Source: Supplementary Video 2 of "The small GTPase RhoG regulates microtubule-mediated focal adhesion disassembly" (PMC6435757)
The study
Focal adhesions are protein complexes that attach a cell to the surface beneath it and link that surface to the actin cytoskeleton. The authors stably silence RhoG, a Rho GTPase related to Rac, with a lentiviral shRNA in human SUM159 breast cancer cells, and compare these knockdown cells with cells carrying a non-targeting shRNA, to test what RhoG does in adhesion behaviour.

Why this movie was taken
It is the RhoG knockdown half of a pair; Supplementary Video 1 shows control cells. The cells express GFP-paxillin (green), which marks focal adhesions. Single panel, live confocal imaging with a 63x objective, one frame every 10 s for about 40 min (printed clock in min:sec, 00:00 to 41:30). Scale bar 5 µm. Cells for this assay were plated in glass-bottom dishes; whether this one had a protein coating is not stated.

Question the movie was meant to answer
How do individual focal adhesions in a RhoG knockdown cell appear, change in brightness and position, and disappear over time?

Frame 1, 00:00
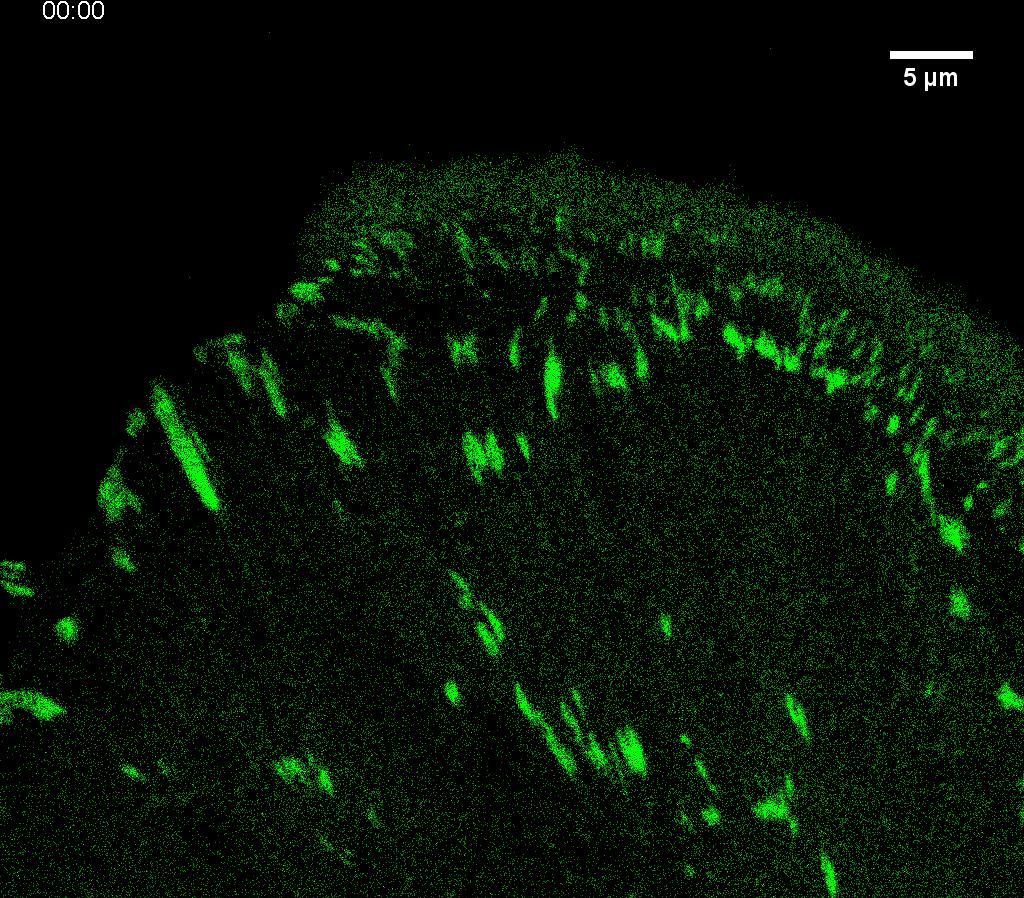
This RhoG-silenced breast cancer cell grips the glass through focal adhesions, clusters in which integrins bind the surface below while paxillin, talin and vinculin connect them to actin. In migrating cells generally, Rac-driven actin polymerisation pushes out a lamellipodium, and small nascent adhesions form beneath it. Most of these dissolve within minutes; others catch actin bundles, and myosin tension makes them recruit more protein and elongate along the pull. Older adhesions must later be dismantled so the cell can advance. GFP-paxillin reports each site's assembly and loss, so the movie can test how this cycle runs with little RhoG; the control movie is needed to assign any difference to it.

The cell already looks polarised. Along its broad outer margin lies a lamellipodium roughly 5 µm deep, filled with diffuse, probably unbound or thinly spread paxillin. Faint, small adhesions crowd at its rear, and brighter, longer ones sit a few micrometres further in, the spacing expected if adhesions mature as the edge moves past them. The flank lacks this broad sheet and carries a streak about 8 µm long pointing inward, probably anchoring a contractile stress fibre. Elongated adhesions also lie well under the cell body. A single frame cannot show which are growing, sliding or dissolving.

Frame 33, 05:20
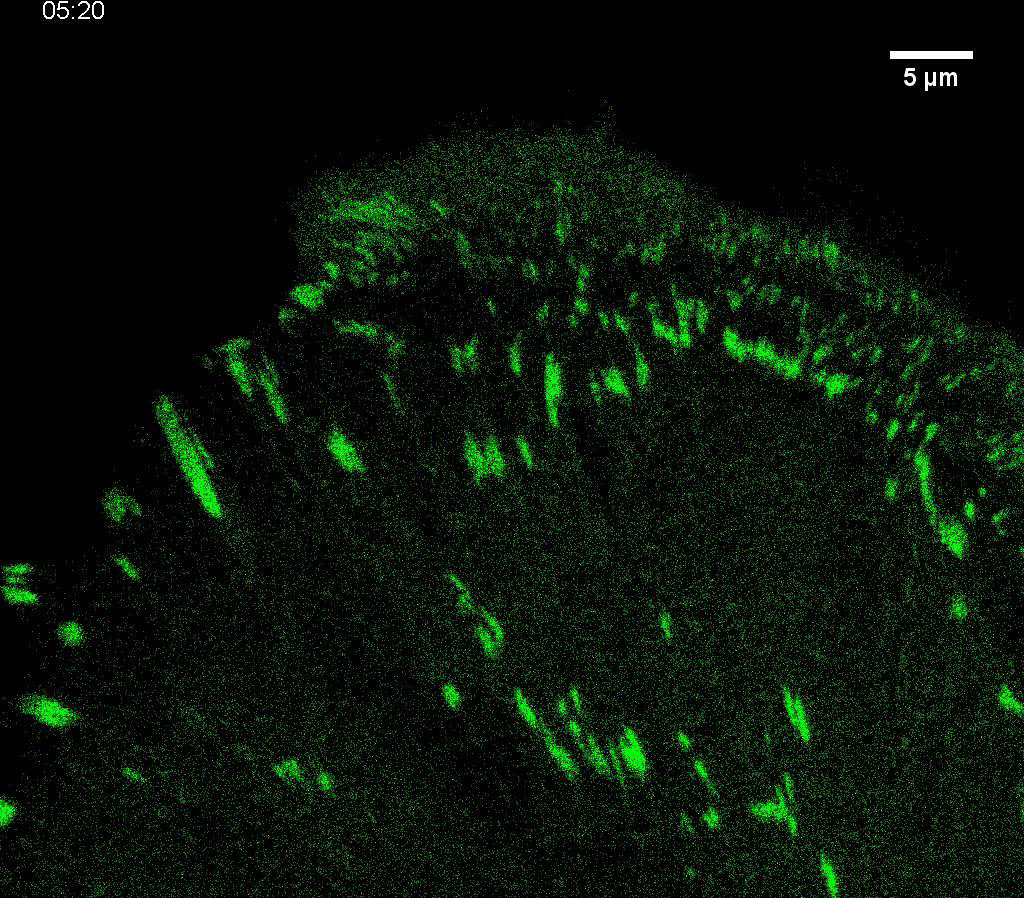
The advancing margin has divided into regions that behave differently. The crest pushes forward about 1.5 µm, while the neighbouring margin draws back by about 1 µm and its lamellipodium narrows. New small adhesions gather close to this receding edge from about 02:40. In other cells, protrusion pauses let actomyosin load and strengthen nascent adhesions, probably the case here too. Part of this sheet may instead have lifted out of the optical section as a ruffle, since faint signal lies beyond the edge.

At the crest's shoulder, paxillin builds into a cluster of streaks ahead of the older adhesions, already clear by 01:50.

Along the flank, small peripheral adhesions fade or vanish. The long streak loses nearly 1 µm from its outer end while its inner tip shifts only slightly inward, suggesting outer-end disassembly plus perhaps a little sliding under tension. Most large adhesions beneath the body hardly change, so turnover is concentrated at the periphery.

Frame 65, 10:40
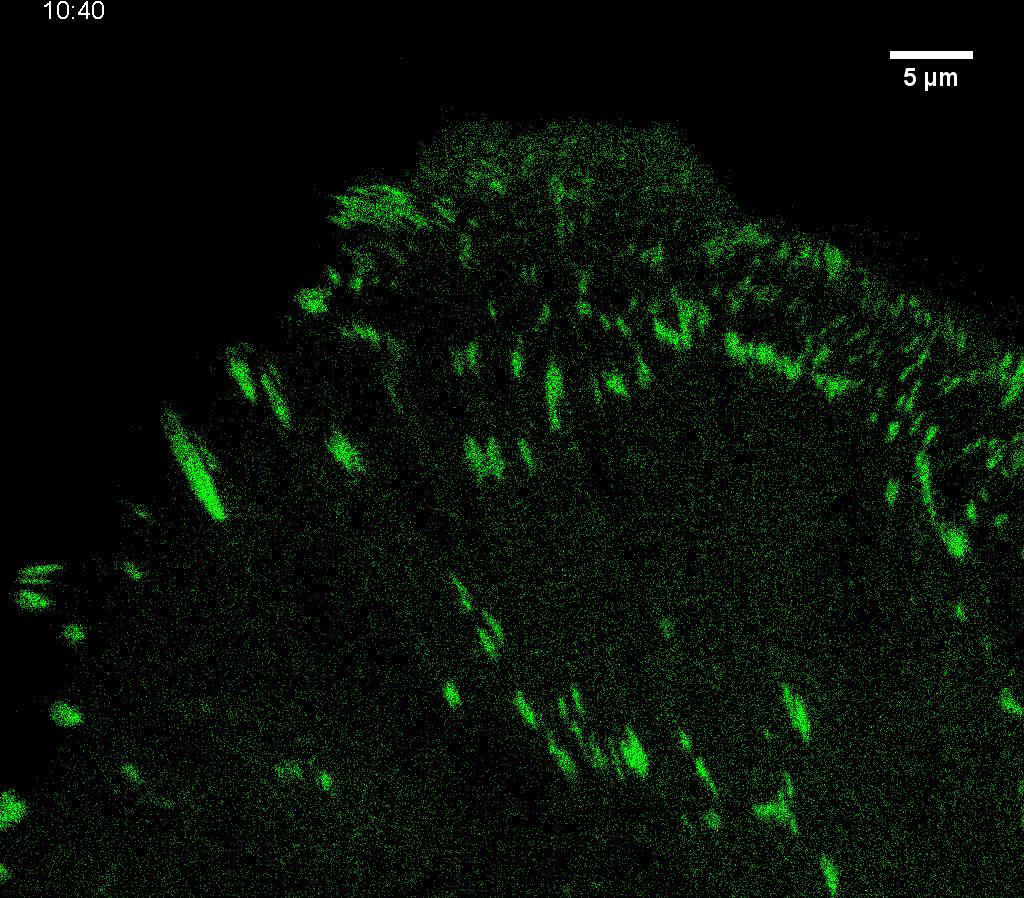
The cell now confines protrusion to a narrower central lobe and withdraws the shoulder next to it. By about 07:10 the thin sheet around the shoulder's paxillin cluster has largely gone, leaving the cluster's streaks at the cell margin. They persist and sharpen, while several small adhesions just behind them fade. Attached integrins probably resist the retreat there, and actomyosin pull may align the streaks. The lobe's far side bulges forward about 2 µm while its tip barely advances, and faint paxillin spots gather inside it by 10:40, probably nascent adhesions.

On the flank, adhesions yield in different ways. A pair of small ones shifts inward by more than 1 µm at both ends, consistent with sliding under tension. A nearby larger adhesion loses roughly 2 µm from its outer end with little inner movement, as does the long streak to a lesser extent, so disassembly dominates there. Most large adhesions beneath the body hold position, although a few small ones dim.

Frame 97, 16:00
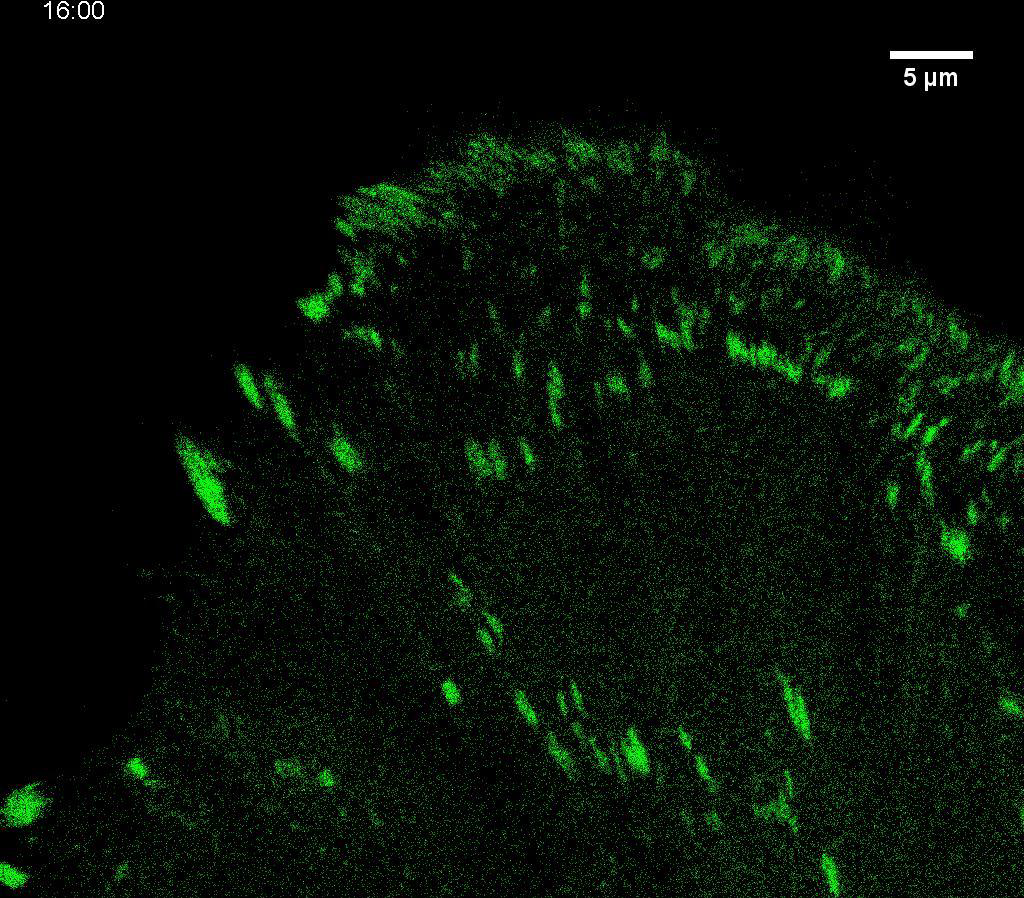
The cell now lets go of part of its flank. Five or so small peripheral adhesions give way one after another: the outer ones are already dimming by 11:30 and gone by about 14:30, a rounder one holds until 13:00 and is gone by 15:10, and the last faint remnant lingers to nearly 16:00. Most drift inward by 0.5 to 1 µm as they fade, their outer ends going first, so tension probably drags on weakening sites. Thin strands briefly link their remnants to the cell at 14:10, probably retraction fibres. The margin then lies roughly 5 µm further in, as a smooth concave arc between surviving anchors, the shape expected when contractile tension pulls a free edge between fixed points. Paxillin loss precedes most of the retreat, so weakened attachment probably permits it. The small adhesion at the arc's base brightens, perhaps as load shifts onto it. The long streak loses another 1.5 µm or so from its outer end; its inner tip moves far less.

At the front, the lobe stops advancing and its diffuse sheet thins. Short paxillin streaks assemble along its edge, first beside the shoulder cluster by 12:30 to 13:20, then across the lobe, supporting the idea that stalled protrusion favours adhesion strengthening. Most large adhesions beneath the body stay, though several dim.

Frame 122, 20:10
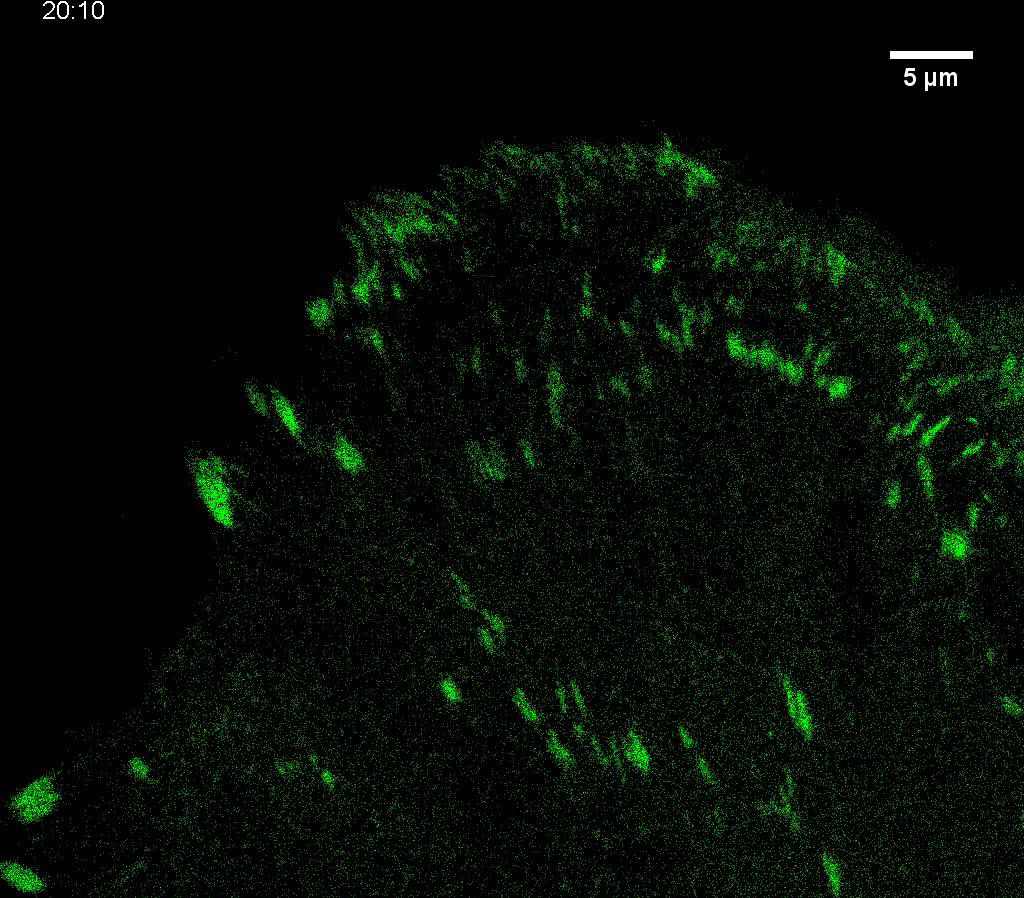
The cell shifts its protrusion sideways. The central lobe draws back by about 1 µm at its crest, while the margin beside it, which retreated earlier, now advances 1 to 2 µm as a new sheet of diffuse paxillin, clearest from 18:50. Actin assembly probably resumes there. At the junction, the lobe's far corner gathers paxillin into a brighter cluster by 20:10. The shoulder cluster instead dims and separates into thinner streaks, so strengthening during a stall did not make those adhesions permanent.

On the flank, the arc moves roughly 2 µm further in near its upper anchor, the long streak. That streak loses about 1.5 µm more from its outer end, while its inner tip shifts only about 0.3 µm, so outer-end disassembly dominates. Between the streak and the shoulder lie two short parallel adhesions, and the outer one shortens and fades. Near the arc's lower end, the inner tips of two larger adhesions move inward about 1 µm as both come further into view, favouring sliding under tension. The small adhesion there dims again, so its earlier brightening was temporary.

Adhesions beneath the body mostly stay put, but many now hold only about half their starting paxillin or less. Diffuse paxillin has fallen by only about a third, so slow disassembly probably adds to bleaching.

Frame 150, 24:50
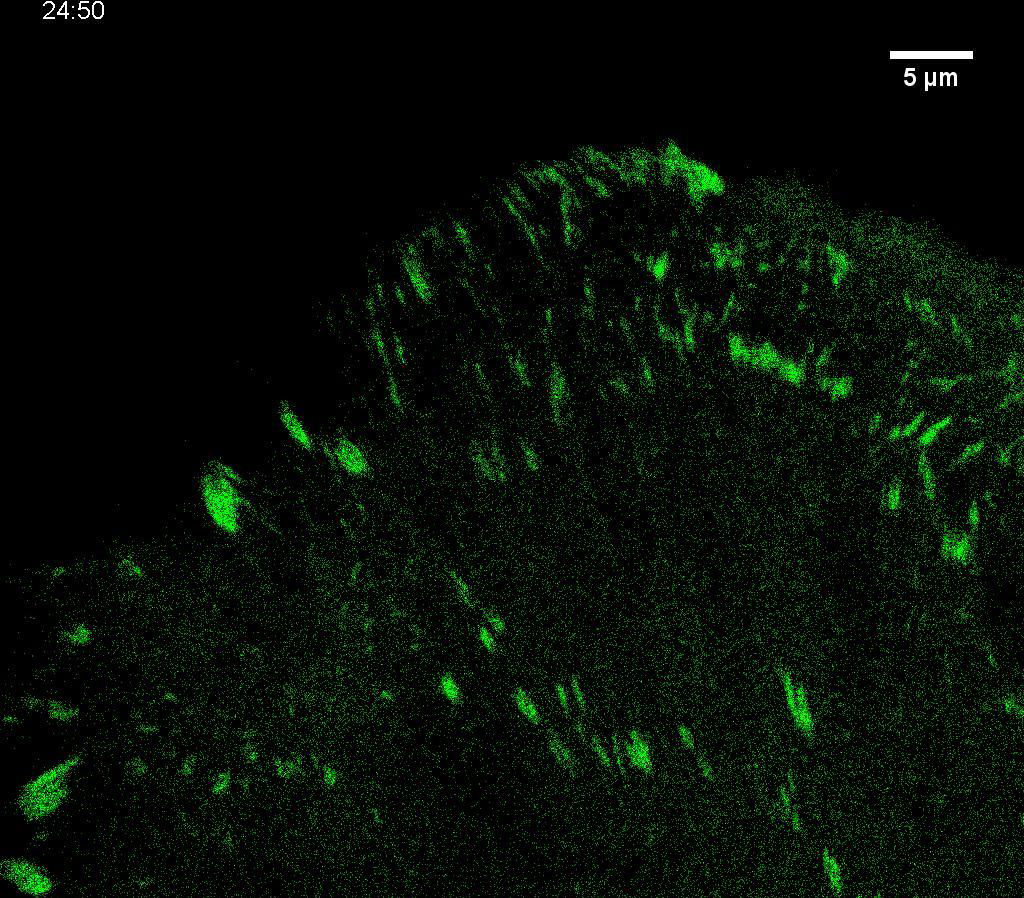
The cell reopens protrusion on the flank it had given up. From about 21:00 diffuse paxillin and tiny spots build behind the concave arc. The edge then spreads, filling the arc with a thin sheet that has advanced roughly 7 µm at its deepest by 24:50. Actin polymerisation probably drives this, so substantial protrusion continues despite RhoG silencing. Most early spots stay faint or vanish, while a few new adhesions brighten near the new edge from 22:30 to 23:20, consistent with selective maturation. The larger adhesion at the arc's lower end gains a pointed inner tip, perhaps by growing along a tensed actin bundle.

The shoulder instead retreats by about 3 µm, mostly after 22:30. Its cluster resolves into thin inward-pointing streaks, its outermost adhesion fades away, and the outer of the two short adhesions between shoulder and streak disappears. Contraction probably aligns the surviving streaks. The lobe's far corner cluster keeps gaining paxillin beside the sheet, which advances about 2 µm more. Adhesions beneath the body largely persist.

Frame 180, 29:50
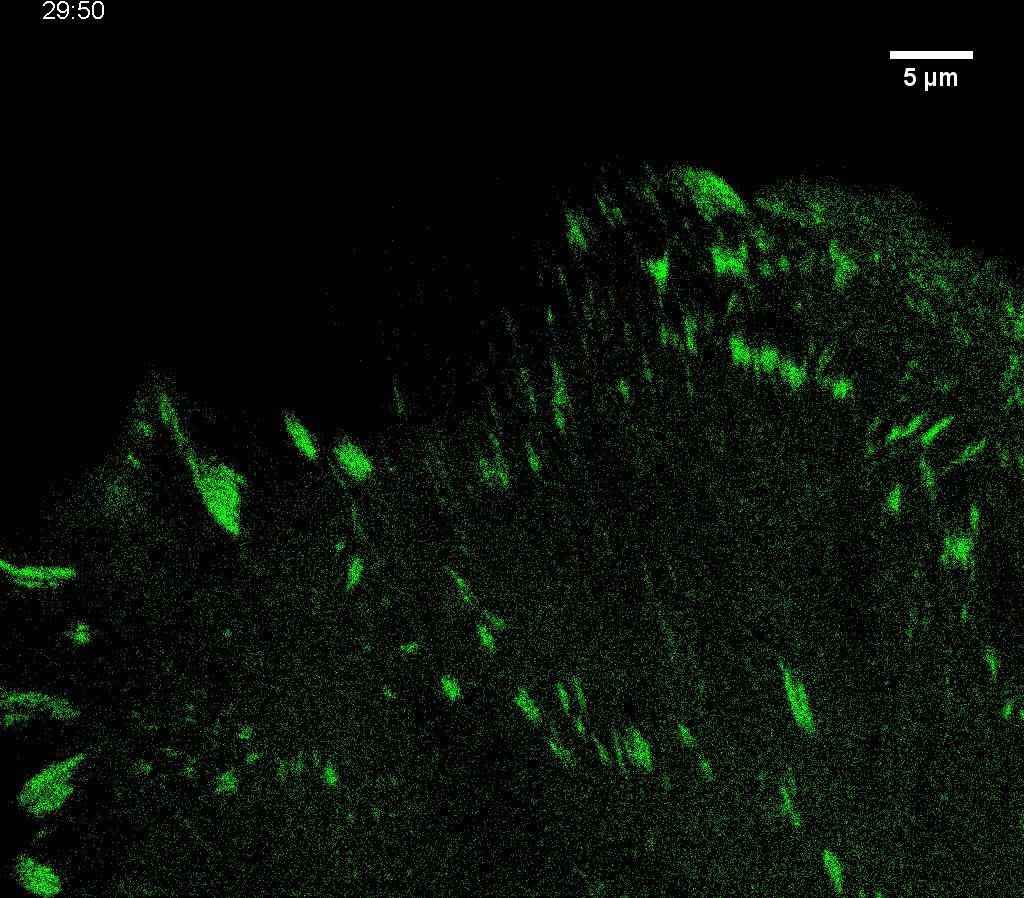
The cell now dismantles most of its shoulder, pulling the margin back about 5 to 9 µm. The shoulder's largest adhesion first stands alone outside the receding margin, then loses paxillin almost in place from 25:40 to 29:00. Retreat here outruns complete disassembly, unlike the earlier flank loss, where fading came first. Thin streaks nearby shorten from their outer ends or vanish, probably as contraction peels away weakened attachments.

The flank, meanwhile, spreads another 5 µm or so. One small spot there grows into a streak over 4 µm long, brightening between 25:40 and 27:20, so new adhesions can still assemble and elongate with RhoG silenced. By 29:00 the arc's upper anchor extends a thin paxillin tail outward into a pointed protrusion, reversing its long outer-end loss, perhaps by assembly along an actin bundle.

An adhesion also strengthens well behind the flank margin, so assembly is not confined to the edge. The newer front sheet pushes out another 1 to 1.5 µm along its middle but stalls to either side. Most adhesions beneath the body persist.

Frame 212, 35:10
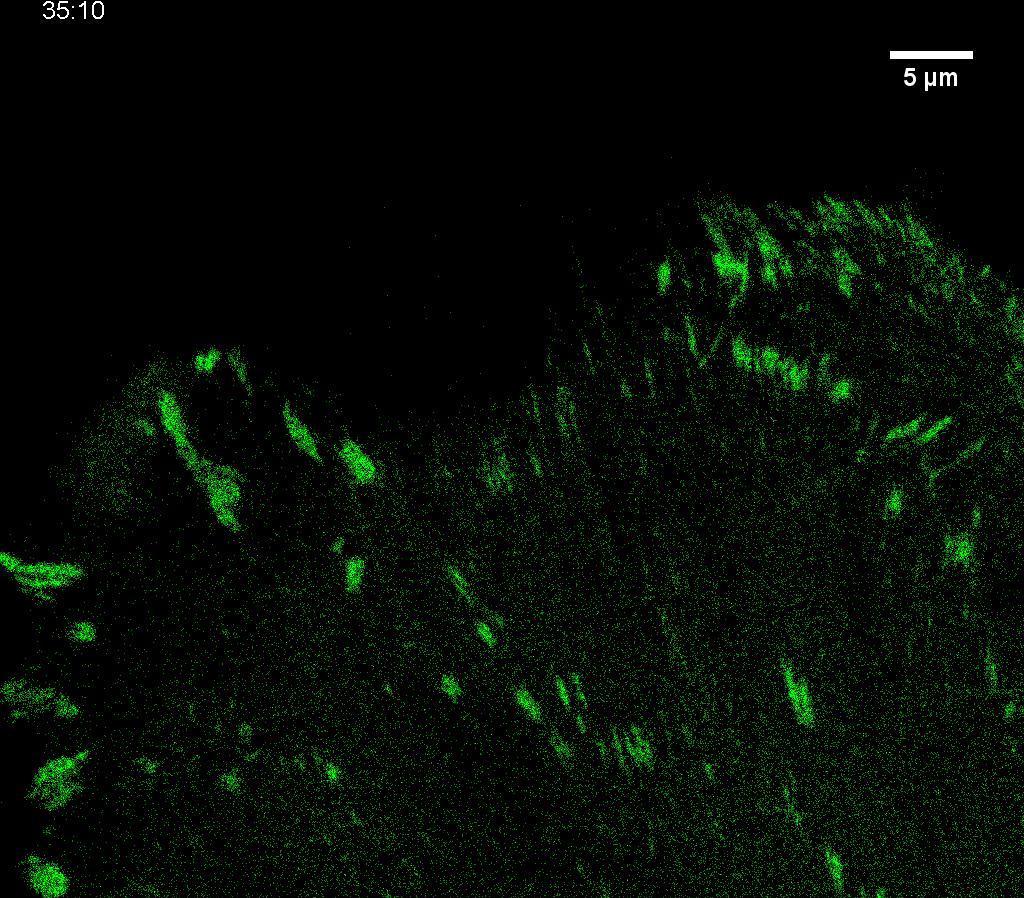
The front sheet, no longer advancing, now consolidates its hold while the older lobe beside it comes loose. The sheet's edge slips back by about 1 µm, and its diffuse paxillin thins and gathers into a row of short, aligned streaks, emerging from about 32:30 and distinct by 35:10. This again fits actomyosin loading nascent adhesions once protrusion stops.

The lobe's far corner cluster was a large adhesion, yet by 33:20 to 34:20 it splits into streaks reaching inward, then loses most paxillin from its outer part. The crest draws back about 2 µm, its shoulder-facing side falls back roughly 4 µm, and the adhesions there disappear, so tension probably remodels the cluster before its attachment fails.

On the flank, the upper anchor's outward tail thickens while its older, inner body dims, shifting paxillin outward within one adhesion. Small new adhesions appear at the protrusion's tip by 32:30. Of two large adhesions lower down, one moves inward roughly 0.5 µm at both ends with its paxillin unchanged, consistent with sliding; the other loses about 0.8 µm from its outer end and a fifth of its paxillin. Most adhesions beneath the body persist, though several small ones fade.

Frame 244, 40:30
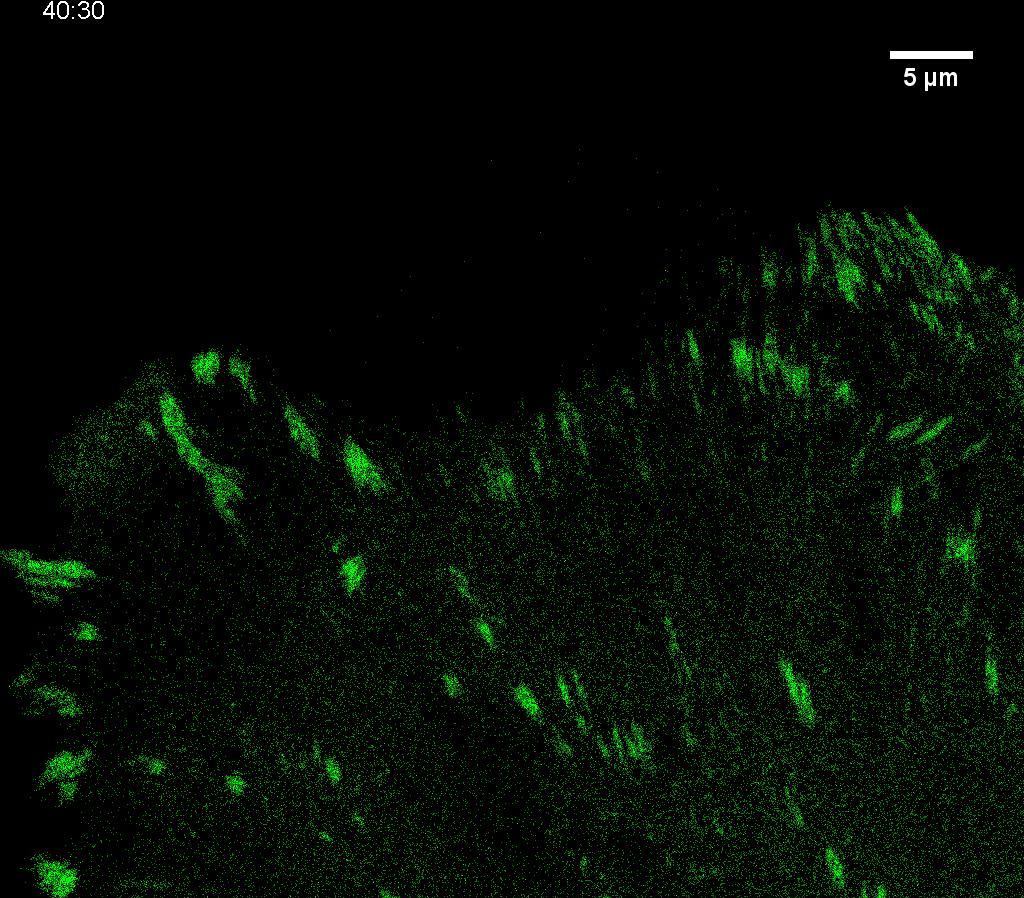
The cell now dismantles most of its older lobe, and the margin there falls back several micrometres onto adhesions laid down earlier. The adhesion stranded outside this edge fades almost in place and is gone by about 38:40. The lobe's largest remaining cluster instead thins, sending strands of paxillin inward to the older row between 37:00 and 38:40 before most of its signal goes. These strands probably follow tensed actin bundles. The row's outermost adhesion then brightens by about half, perhaps as load passes to it.

Next to the lobe, the sheet's edge slips back by 1 to 2 µm, less further along, but its streaks lengthen and separate, and a cluster where sheet meets lobe gains paxillin. Retreat and strengthening therefore proceed side by side, suggesting local control.

On the flank, the protrusion's tip adhesion enlarges while the upper anchor's inner body keeps thinning. Lower down, one large adhesion slides inward another 0.5 µm at both ends, whereas the one above it loses about 0.8 µm more from its outer end, with little inner movement, and about a quarter of its paxillin. Sliding and outer-end disassembly thus occur in neighbouring adhesions. Most adhesions beneath the body persist but continue to dim.

